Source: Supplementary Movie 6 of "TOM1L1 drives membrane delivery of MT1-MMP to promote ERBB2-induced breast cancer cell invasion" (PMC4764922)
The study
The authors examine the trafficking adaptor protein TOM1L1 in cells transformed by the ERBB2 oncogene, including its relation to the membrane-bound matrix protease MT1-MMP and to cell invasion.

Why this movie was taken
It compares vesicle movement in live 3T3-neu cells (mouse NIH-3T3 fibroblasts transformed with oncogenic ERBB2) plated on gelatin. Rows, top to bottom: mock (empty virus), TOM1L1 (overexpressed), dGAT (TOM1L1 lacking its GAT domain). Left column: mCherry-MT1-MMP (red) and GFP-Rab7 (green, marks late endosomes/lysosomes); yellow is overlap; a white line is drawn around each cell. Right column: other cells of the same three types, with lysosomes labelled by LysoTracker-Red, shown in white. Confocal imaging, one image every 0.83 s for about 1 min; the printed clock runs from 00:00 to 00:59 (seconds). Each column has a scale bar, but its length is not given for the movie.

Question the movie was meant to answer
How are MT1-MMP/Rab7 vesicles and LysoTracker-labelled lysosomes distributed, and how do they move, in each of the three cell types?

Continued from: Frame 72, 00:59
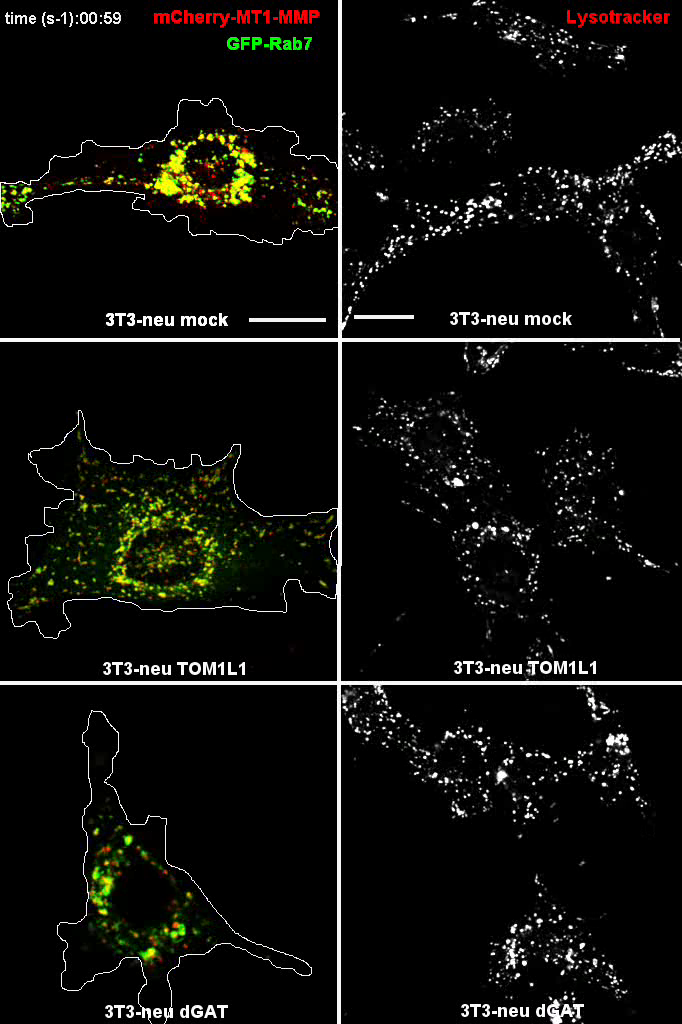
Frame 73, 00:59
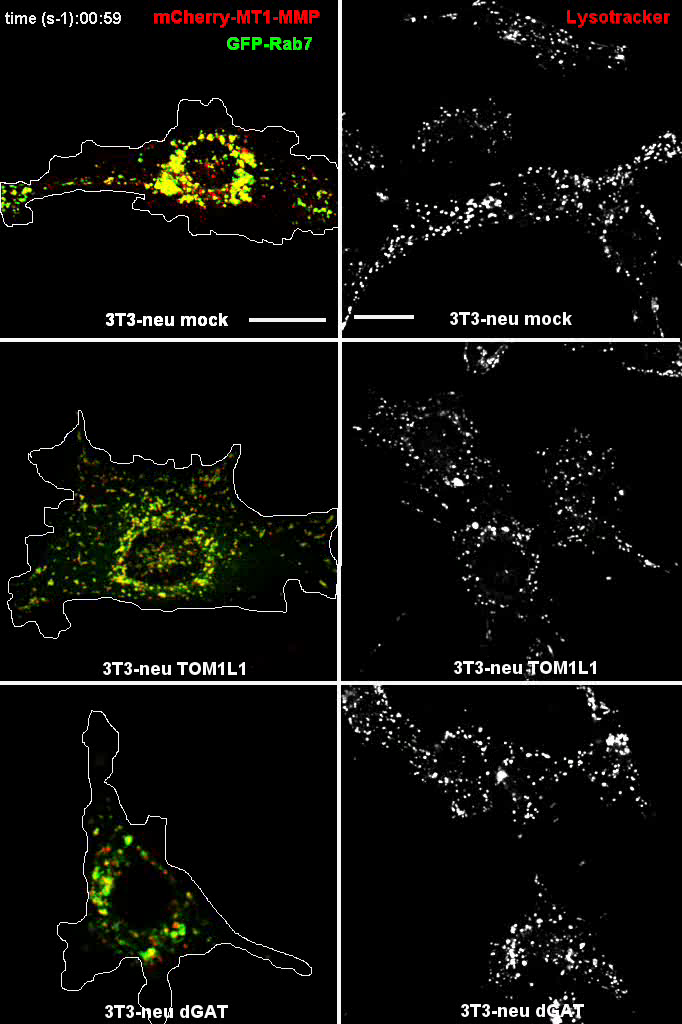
The three cells show no resolvable endosome movement here. The clock still reads 00:59, and the mock cell keeps its perinuclear cluster and the carriers along its extensions in place. The TOM1L1 cell's small double-labelled endosomes remain dispersed, the dGAT cell's larger endosomes stay near the nucleus with the protrusions nearly empty, and LysoTracker-loaded compartments do not visibly shift.

All six fields match the previous image almost exactly, so this is most likely the same time point encoded twice, and a faint sharpening reports no protein delivery.

This interval therefore adds no evidence about transport. The difference in endosome position, and its possible dependence on GAT, still rests on one cell per condition, and its mechanism, whether motor recruitment, release from perinuclear tethers or endosome size, remains open.

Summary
These ERBB2-transformed fibroblasts hold a store of MT1-MMP in Rab7-positive late endosomes. From other work, cancer cells send MT1-MMP from such stores to the surface, and kinesin and dynein position them on microtubules (PMC6015082). The mock cell crowds large double-labelled endosomes around its nucleus, with smaller carriers along its extensions. The TOM1L1 cell spreads small ones into its corners while keeping a perinuclear ring. The dGAT cell confines its endosomes to the nuclear region: the fifth of the cell lying more than one nuclear diameter from the nucleus holds about 1% of the MT1-MMP and Rab7 signal. All three layouts persist to 00:59.

Within these layouts, a minority of small carriers make directed runs with pauses and reversals. In the dGAT cell, an MT1-MMP-rich carrier ran to the base of the upper protrusion at 7–11 s, paused and retreated by 20 s. In the TOM1L1 cell, a peripheral carrier slid inward at 22–30 s and returned at 34–41 s. In the mock cell, one carrier shuttled along an extension and another moved back to the perinuclear cluster at 47–54 s, beside a stationary row of Rab7-rich endosomes. Most LysoTracker-loaded compartments stayed put, but single ones ran in all three conditions. The mock cell's late brightening reflects display scaling. No surface delivery or gelatin degradation was visible.

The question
The movie answers partly. Distribution is the clearer half: MT1-MMP/Rab7 endosomes are mainly perinuclear in mock and dGAT cells and dispersed in the TOM1L1 cell, throughout the minute. This suggests dispersal needs GAT, but rests on one cell per condition, without showing that TOM1L1 and dGAT are expressed equally. LysoTracker-labelled lysosomes extend into processes in all three conditions, with no convincing difference beyond finer, dimmer spots in many TOM1L1 cells.

Movement is visible but does not separate the conditions. Every cell type shows directed runs in both directions or none net, and tracked MT1-MMP spots spent only about 2–3% of four-second windows in such runs, slightly more in the TOM1L1 cell. That margin is not decisive for one cell each, because crowding hides runs in the mock cluster. In a companion movie of the study with seven to ten tracks per cell, MT1-MMP endosomes travelled farthest in the TOM1L1 cell, so a real difference in run length is plausible; testing it here would need many cells and a stated scale.

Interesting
First, the TOM1L1 cell lacks the large endosome clumps of the mock cell. The mock cell's carriers outside those clumps are about as small as TOM1L1 endosomes, so TOM1L1 may release or separate endosomes rather than shrink them. In other cells, an ER ubiquitin ligase retains vesicles near the nucleus through ubiquitin-binding adaptors (PMC4930482); TOM1L1 might compete for such tethers through GAT. Confidence is low. Measure endosome volumes by electron microscopy and test whether removing the tether disperses endosomes in dGAT cells.

Second, acidic compartments line mock-cell processes, whereas Rab7 endosomes crowd the nucleus. GFP-Rab7 overexpression might itself draw endosomes inward through RILP and dynein, or these could be distinct compartments. Confidence is low, because different cells are compared. Image LysoTracker with endogenous Rab7 in the same cells, with and without GFP-Rab7.

Third, the large dGAT endosome facing the upper protrusion is Rab7-rich and MT1-MMP-poor throughout, while an MT1-MMP/Rab7 endosome beside it becomes joined to its neighbour by a beaded thread at about 49–59 s. Cargo might leave such endosomes through tubules. The large endosome's further loss of MT1-MMP signal, about a fifth, hardly exceeds the cell-wide fading of mCherry, so bleaching explains most of it. Confidence is low. Correct for bleaching, quantify per-endosome ratios and image the threads at higher resolution.

